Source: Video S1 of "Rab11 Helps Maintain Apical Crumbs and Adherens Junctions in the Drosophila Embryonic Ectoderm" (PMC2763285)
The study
The authors examine where the adherens junction protein DE-cadherin is found in two embryonic epithelia, the ectoderm and the amnioserosa, and test what the trafficking regulators Rab11 and Rab5 do there, using fixed and living embryos.

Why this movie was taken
It is part of the basic description of DE-cadherin in the normal ectoderm, with no Rab manipulation. A living stage 9–10 embryo expresses Ubi-DEcad::GFP, DE-cadherin fused to GFP, so brightness reports where the tagged protein is. The matching still is described as ventral ectoderm. One greyscale panel, spinning-disc confocal, 25 °C. Images were captured every 10 s; if each of the 223 frames is one capture, the movie covers about 37 min. No clock or scale bar is visible in the frames supplied, and the focal depth and embryo orientation are not stated for the movie. In this tissue at these stages, cells may change shape, rearrange or divide.

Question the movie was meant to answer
Where in ectodermal cells is DE-cadherin-GFP found, and does its distribution change over time?

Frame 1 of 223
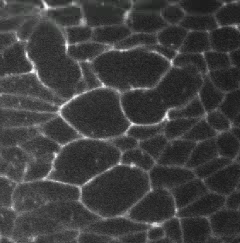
The ventral ectoderm is a single-layered epithelium whose cells are held together by DE-cadherin. The cadherin binds its counterpart on the neighbouring cell and connects through catenins to cortical actomyosin, forming a belt of adherens junctions near the apical surface. From other work, endocytosis and recycling, involving Rab5 and Rab11, keep this pool turning over, so junctions can be remodelled without the sheet coming apart. The movie asks where the tagged cadherin sits and whether that changes as cells reshape.

At the start the sheet is continuous: DE-cadherin-GFP outlines almost every cell, while most cell interiors are dim. The junctional pool is uneven, with bright stretches and concentrations at many vertices where several cells meet. Faint puncta inside some cells could be trafficking vesicles, though a single plane cannot separate these from membrane seen at an angle.

The tissue is already remodelling. A cluster of cells has much larger, rounded outlines than its neighbours, probably because they have entered mitosis. An elongated, bent cell beside them is indented on one side, perhaps an early cleavage furrow, and another long cell may also be dividing. Junctions persist around all of them, while narrow neighbours converge on one vertex as though stretched. Later frames must test whether these cells divide.

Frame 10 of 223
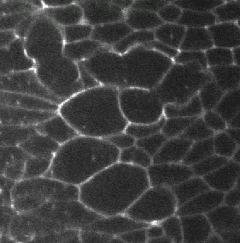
Cytokinesis is now visible: over roughly 90 s, three of the large cells constrict, supporting the earlier suggestion that they are mitotic. The upper-left elongated cell narrows to a waist, its neighbours following on both flanks. The bent cell's notch sharpens, and the large cell above it turns a shallow dent into a steadily deepening V while its opposite side stays nearly flat, so that furrow is advancing mainly from one side. No cadherin-lined interface yet separates any prospective daughters.

A contractile actomyosin ring probably drives this ingression, though only cadherin is labelled. DE-cadherin-GFP remains concentrated at the V's tip and beside the bent cell's notch, suggesting that adhesion transmits the pull and draws neighbouring membrane inward. Local brightening could reflect clustering or folded membrane, and need not mean new cadherin delivery.

The other large, rounded cells show no furrow and keep their junctions, perhaps because they are at an earlier mitotic stage.

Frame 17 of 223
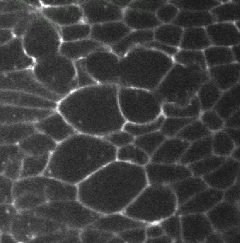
The three dividing cells have moved deeper into cytokinesis over about 70 s. In the cell with the V-shaped furrow, the tip advances and separates two rounded, unequal lobes, while the opposite margin still barely bends. The upper-left cell's waist tightens into two rounder lobes, and the bent cell's notch keeps its two halves distinct. Only faint signal spans these necks, so neither completed separation nor a mature daughter–daughter junction can be claimed.

Cadherin remains strong where neighbours meet the furrows, so those contacts probably stay engaged under the ring's pull. The dim necks suggest that the new interface lags in accumulating cadherin, though membrane sloping out of the plane would also look faint. The larger lobe of the bent cell develops an uneven, patchy outer margin, perhaps from cortical bulging or tilted membrane.

The other large, rounded cells change little and show no furrow, so division is not synchronous across the cluster. The narrow cells still converge on their bright shared vertex.

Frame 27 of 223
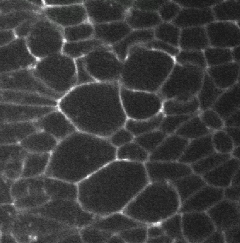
The three dividing cells are beginning to seal their furrows: over about 100 s their pinched necks close further and faint DE-cadherin-GFP starts to mark the boundary between prospective daughters. In the upper-left cell, the two lobes are now rounder and a thin signal runs between the bright furrow edges. In the V-furrowed cell, a dim, incomplete line extends from the tip toward the opposite margin, and the bent cell's neck is also partly bridged. Signal on these interfaces stays much weaker than in older junctions, so cadherin probably accumulates after the membranes meet. Delivery from vesicles and sliding in from neighbouring contacts remain equally possible sources, and complete separation cannot be judged here.

The bent cell's larger lobe has lost its patchy margin and regained a smooth outline, which fits transient cortical bulging that subsides as tension evens out, although membrane tilting back into focus could look similar. The remaining large cells still show no furrow.

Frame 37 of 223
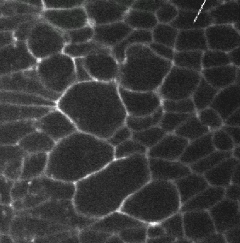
A fourth cell in the mitotic cluster now enters late division, confirming that the cluster divides out of step. Over about 100 s, the large cell near its lower end stretches by nearly a fifth along one axis, pushing aside the small neighbour at one pole. As it lengthens, its flank against the adjacent rounded cell bends inward, with a fainter bend opposite. This sequence fits anaphase elongation followed by the first ring contraction, though spindle and myosin are unlabelled. Cadherin stays continuous along both flanks, so the neighbours follow the indentation. The other large undivided cells show no clear furrow.

The first daughter boundaries meanwhile gain cadherin. Between the upper-left cell's daughters the DE-cadherin-GFP signal roughly doubles, and beyond the V-furrowed cell's tip the interface, still diffuse, fills in to about 70% of an ordinary contact, so both junctions are assembling within minutes. The tip itself broadens into a blunt gap with cadherin bright on both edges. Margins away from the furrows dim in this cell's larger lobe and the bent cell's smaller lobe, while a nearby contact stays bright. Daughters changing height or tilt could explain this, as could cadherin loss or redistribution.

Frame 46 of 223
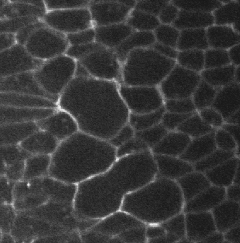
Division now spreads to a fifth cell while the fourth moves into clear cytokinesis, so the cluster is dividing in sequence. The fourth cell's furrow deepens on both flanks but unequally: beside the lower rounded cell a shallow bend becomes a sharp notch, while the opposite flank curves in gently. Over the last 30–50 s, the large central cell lengthens and its flank beside the shared bright vertex buckles inward, with the small neighbour bulging into the space. This probably marks its first ring contraction, since steady inward curving with elongation is hard to explain by neighbour pushing alone. DE-cadherin-GFP remains strong along both indenting flanks, so these contacts keep their cadherin while the cortex contracts, although the tag cannot show whether it stays bound to its partner across the contact.

In the upper-left cell, the daughters become less round, fitting mitotic exit. The bright spot at one edge of their furrow fades, suggesting that cadherin concentrated there disperses or leaves the plane. The V-furrowed cell's cleft narrows into a seam brighter but broader than an ordinary contact, perhaps closely apposed membranes still sharpening into one junction.

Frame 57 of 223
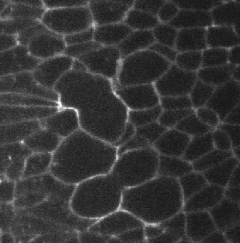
The fourth and fifth cells advance through cytokinesis nearly three minutes apart, judged by equal narrowing. In the fourth, ingression evens out: the flank that had only curved gently sharpens to match the opposite notch, and the neck narrows by about a quarter between two rounder lobes. No DE-cadherin-GFP line crosses it, so the daughters still appear connected in this plane, again with ingression preceding a visible new junction.

The fifth cell's deepening notch, and its further lengthening by about a fifth, strengthen the case for cytokinesis. Its lobes extend to either side of the notch, one squeezing the small cell at its pole into a crescent, while the opposite flank stays only shallowly concave. Unequal neighbour resistance or an off-centre ring could cause this bias. Cadherin remains continuous around the notch, but this contact was already bright before it folded, so brightness need not mean furrow recruitment.

The V-furrowed cell's seam persists, and the daughter on one side becomes more angular, consistent with mitotic exit. The two remaining large rounded cells still show no furrow of their own.

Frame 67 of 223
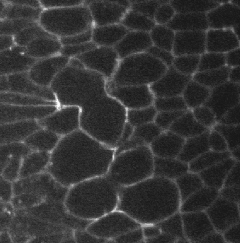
The fifth cell advances from an early one-sided dent to clear cytokinesis: over about 100 s its neck narrows by roughly a quarter. The first notch sharpens into a corner, while the opposite flank, previously only shallowly concave, now folds inward too. The ring therefore probably pulls on both sides, with the first flank leading. The small neighbour extends a corner into the notch as its contact lengthens. DE-cadherin-GFP remains continuous and bright along that contact, so the neighbour probably stays attached, but the frames cannot show whether new cadherin arrives or existing cadherin is drawn in.

Where the opposite flank meets the V-furrowed cell's seam, the signal spreads into a diffuse, mottled patch. The ingressing cortex may be tilting attached membrane into view; vesicle accumulation is less certain.

The fourth cell's neck narrows only slightly and still lacks a distinct cadherin line, suggesting that ingression has slowed before junction assembly. The two undivided rounded cells remain unfurrowed.

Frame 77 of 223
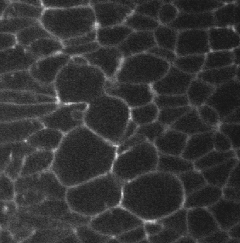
The fifth cell enters the late part of ring constriction: over about 100 s its neck narrows by roughly another third, and both lobes become rounder. The first notch still drives deeper, its small neighbour stretching a corner in after it. DE-cadherin-GFP marks the notch tip and lengthening contact while the nearby shared vertex dims by about a fifth beyond the overall fading. Cadherin may be spreading along the contact, but loss or movement out of focus is also possible. No distinct junction crosses the neck yet.

In the last 30 s or so, a faint ring of signal appears inside that small neighbour's outline, against one lobe of the fifth cell. It is too large for a typical recycling endosome; a cortical bleb from the dividing cell, carrying apposed membrane with it, seems likelier, though a large internal compartment cannot be excluded.

In the fourth cell the neck narrows little further while the haze across it more than doubles, to about two-thirds of an ordinary contact. Cadherin is therefore accumulating between these daughters once ingression has slowed, before a sharp junction is visible. One daughter becomes more angular, fitting mitotic exit. The two undivided rounded cells remain unfurrowed.

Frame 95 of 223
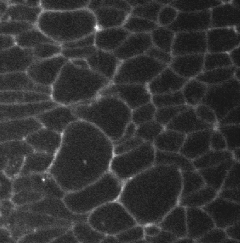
The fifth cell now closes its furrow, and a daughter–daughter boundary appears. Over about 3 min the neck first narrows steadily, then the two flanks meet within roughly the last minute. DE-cadherin-GFP between the daughters climbs as they close and ends patchy but, on average, about as bright as ordinary contacts, so accumulation here accompanies the end of ingression. Stacked furrow edges could add to this signal. The bright notch contact thins and dims, and the small neighbour's wedge largely withdraws as one daughter spreads beneath its sister. The narrow cells that had shared one vertex now meet the dividing cell at separate points, so this rosette-like meeting opens as the furrow closes. The faint ring blurs into the spreading edge, favouring a protrusion of the dividing cell over an internal compartment.

Both undivided rounded cells swell by about 15% in this plane. One lengthens; the lower first becomes rounder, then lengthens along a new axis. Both may be entering anaphase, though neither has a definite furrow. One gains a bright central punctum, perhaps a cadherin-containing endosome or a speck of apical membrane. Between them, the fourth cell's daughter is squeezed longer, while signal at its division site rises and then levels off, as a consolidating junction would.

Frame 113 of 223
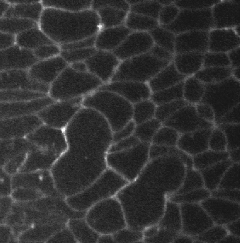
The last two large rounded cells of the central cluster now enter cytokinesis, almost together, confirming that their elongation led to division. Over about 3 min each waist narrows by roughly a quarter. In the upper cell one flank leads and the other folds clearly only in the last minute. In the lower cell one flank forms a deep notch while the other, against the fourth cell's daughter, stays nearly straight, so uneven ingression recurs.

DE-cadherin-GFP was already strong where the upper cell's flanks later fold, so existing contacts are pulled inward. A vertex beside this furrow brightens by more than half, and the vertex where the lower cell's notch forms brightens as the notch begins, then falls back. Clustering under tension could do this, as could membrane stacking. The central punctum fades or leaves the plane; its identity remains open.

Above this pair, mottled signal beside the earlier divisions sharpens into a more continuous line without growing brighter, consistent with junction consolidation. Another large cell at the top swells by roughly a tenth and dents on one side; mitotic rounding against a pressing neighbour, or an early one-sided furrow, would fit.

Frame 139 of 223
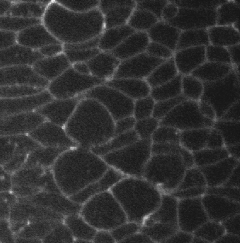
The last two cells of the cluster reach the end of ring constriction over about 4 min, the lower one ahead. Its straight flank catches up first: after about 90 s it folds inward at the corner of the triangular neighbour, then advances until it meets the deep notch in the last minute or so. An uneven DE-cadherin-GFP line now joins them, bright only at the notch end, so the new interface is still filling in. The upper cell narrows to about two-fifths of its former waist between two round lobes, and only haze crosses the neck.

The triangular neighbour is drawn into both furrows, and its lower edge becomes one nearly straight, cadherin-rich contact, probably under tension. Beside the upper furrow, the bright vertex dims late while signal concentrates at the furrow tip; cadherin may be redistributing as the load shifts, though focus could contribute.

The large top cell's dent deepens into a cup, but the cell barely lengthens, whereas each dividing cell it can be compared with stretched by a quarter or more as it furrowed. A neighbour pressing in therefore fits better than one-sided ingression, which is not excluded.

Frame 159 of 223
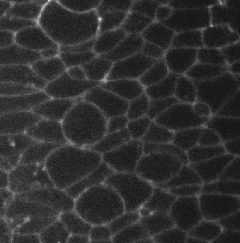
The last two divisions of the cluster now seal. In the upper cell the neck closes within about 100 s: the bright furrow tip moves inward and loses its peak as DE-cadherin-GFP bridges the gap, hazily at first, then as a continuous junction at least as bright as ordinary contacts. The build-up takes about 3 min and overlaps the end of closure; the fading tip fits spreading along the new contact, though delivery or focus could contribute. The upper daughter stays nearly circular but its profile shrinks, while the lower becomes angular, so sisters reshape differently after closure.

In the lower pair, the notch-end accumulation thins and the boundary evens out. One daughter becomes polygonal, and the adjoining cell turns a nearly flat shared contact into a bulge toward it. That cell enlarges by nearly a fifth in this plane and becomes rounder, so it is probably rounding for mitosis, although a softening daughter could help it bulge. The triangular neighbour's straight, cadherin-rich edge bends and dims, consistent with falling tension.

The top cell's cup has not deepened over more than 3 min, as expected if its neighbour presses steadily and not if a furrow were advancing.

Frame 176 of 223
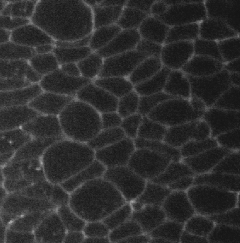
The sheet moves from closing furrows into post-division reshaping, with no new cytokinesis visible over about 170 s. The upper daughter of the last pair to seal loses about an eighth of its area in this plane but gains only slight corners where neighbouring junctions meet it, so its profile contracts before it becomes polygonal. The outer daughter of the lower division, which had a doubled outline, moves toward a single polygonal contour, as expected if cortical tension falls and neighbours regain influence over its shape.

The top cell's cup flattens over about 100 s and its visible margins stay rounded, so a neighbour's push probably made it, though the upper edge then leaves the field. A large rounded cell near the bottom grows by about 15% in area without a notch, in width as well as length; continued mitotic rounding fits better than early anaphase.

DE-cadherin-GFP gathers at the vertex by that cell's tapering end, beside a tiny enclosed profile. This may be a constricting apex, even a delaminating neuroblast, or merely folded membrane. The vertex above the round daughter stays bright, then dims in the last 30–40 s; redistribution or focus could explain this.

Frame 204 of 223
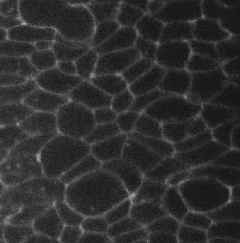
The large cell at the top edge now appears to begin cytokinesis, so division is still spreading through the sheet. Over about 4.5 min it lengthens steadily; roughly halfway through, its lower flank flattens, then folds inward into a widening bend as the neighbour below stretches out beside it. Near the end, the opposite margin also dips, with DE-cadherin-GFP bright there. Two-sided indentation on an elongating cell fits ring contraction better than the neighbour's push favoured for its earlier cup, although part of the cell lies out of view. Cadherin again stays continuous on the bending flank.

The large rounded cell lower down swells by a further fifth or so into a teardrop, still widening and without a notch, so mitotic rounding remains likelier than anaphase; its tapering end remains anchored at the bright vertex. A second cell farther along from that vertex also grows by about a fifth and becomes rounder, probably entering mitosis too. The tiny profile at the vertex reopens as a ring, then shrinks to a spot and fades. Apex closure would fit, but so would membrane leaving the plane.

The outer daughter of the lower division becomes angular while its upper contact blurs, then straightens, probably as membrane tilts during reshaping.

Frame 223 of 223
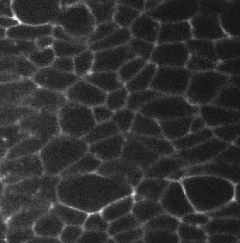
The top cell is now clearly in cytokinesis. Over about 3 min both flanks draw in until two rounded lobes face each other across a hazy neck, with the small cell below filling the notch. This settles the later furrow reading over neighbour pushing, though no distinct cadherin junction spans the neck yet.

The large lower cell switches from swelling to stretching: it lengthens by roughly a quarter while narrowing by about an eighth, and its domed upper flank flattens and finally dips slightly at a cadherin-rich vertex. Anaphase is now likely, with a first furrow possible but unproven. The second enlarging cell hardly lengthens, so it is probably still at an earlier mitotic stage. The tiny profile by the bright vertex returns as a spot and then a faint ring, which argues against completed apex closure. The round daughter above gains corners, as cortical tension probably falls.

DE-cadherin-GFP disperses from the bright patch on the cell between them. Vertices and the large cells' edges sharpen abruptly at the end, partly from focus, so recruitment is uncertain.

Overall, cadherin is mainly junctional but uneven and dynamic: it persists through ingression and builds up on daughter interfaces as furrows close. This movie cannot separate delivery from lateral spreading.

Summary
Ectodermal cells adhere through DE-cadherin at apical junctions, which must hold while individual cells round up, divide and reshape. From other work, catenins link this cadherin to actomyosin, and endocytosis and recycling renew it; in the fly follicular epithelium one delivery route depends on Rab11 [PMC4792928].

At 10 s per frame, three large cells furrowed by 1.5 min, and their daughter boundaries began to gain cadherin by about 4 min. A fourth cell began to furrow at about 6 min and a fifth at 7.5 min; the fifth closed near 15–16 min. Two more were in cytokinesis by 19 min and sealed by about 23–26 min. An eighth, at the upper edge, was in clear cytokinesis by 37 min. A large lower cell had by then swollen to about twice its earlier area and begun to stretch, perhaps starting to furrow, and a neighbour nearby was also rounding up.

Throughout, neighbours kept cadherin-rich contacts with the dividing cells and followed the furrows inward, probably pulled by an unlabelled contractile ring. New daughter interfaces gained cadherin over about 2–3.5 min, during the last part of closure and just after it. Daughters then became polygonal, one also shrinking in this plane, consistent with falling cortical tension, and the sheet stayed continuous.

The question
The movie answers this partly. DE-cadherin-GFP lies mainly along cell outlines, unevenly, with concentrations at many vertices and some contacts (frames 1, 37 and 223). Faint internal puncta could be vesicles, but without a compartment marker or depth series they are unidentified.

The distribution does change. Cadherin persists on contacts drawn into furrows (frames 37 and 77) and builds up on new daughter interfaces until they match ordinary contacts (frames 77–95 and 139–159). Some vertices beside furrows brighten and then dim as the furrow closes, by more than the overall fading. That fading, about a third of junction contrast over the movie and probably bleaching, means slow dimming should not be read as cadherin loss; focus and membrane tilt add further uncertainty. The movie shows that junctional cadherin is dynamic; it does not show whether endocytosis, recycling, lateral flow or membrane folding causes each change.

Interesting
1. Several furrows ingress unevenly, one flank leading (frames 10, 67 and 113). Neighbour resistance or an off-centre ring could cause this. I am confident of the asymmetry in this plane, less so of its cause. Image myosin and cadherin in depth, then laser-cut the neighbouring contacts.

2. Daughter interfaces stay almost free of cadherin until the ring is nearly shut, then fill within about 3 min, perhaps so that adhesion to neighbours is kept until the new junction assembles. The timing recurs in several divisions, but tilted membrane also looks faint and stacked furrow edges look bright. Test with a membrane marker and z-stacks; photoconverted cadherin, with and without Rab11 function, would separate lateral spreading from vesicle delivery.

3. Narrow cells converge on one bright vertex beside the fifth cell (frame 1), but their ends separate as its furrow closes (frames 77–89) and stay apart. Division may resolve this rosette-like meeting point by releasing tension or rearranging contacts; in the ectoderm of slightly younger embryos, divisions do lower junctional tension [PMC12951602]. The spreading is fairly clear, causation speculative. Track every contact, measure recoil after laser cuts, and block mitosis, for example in *string* mutants.

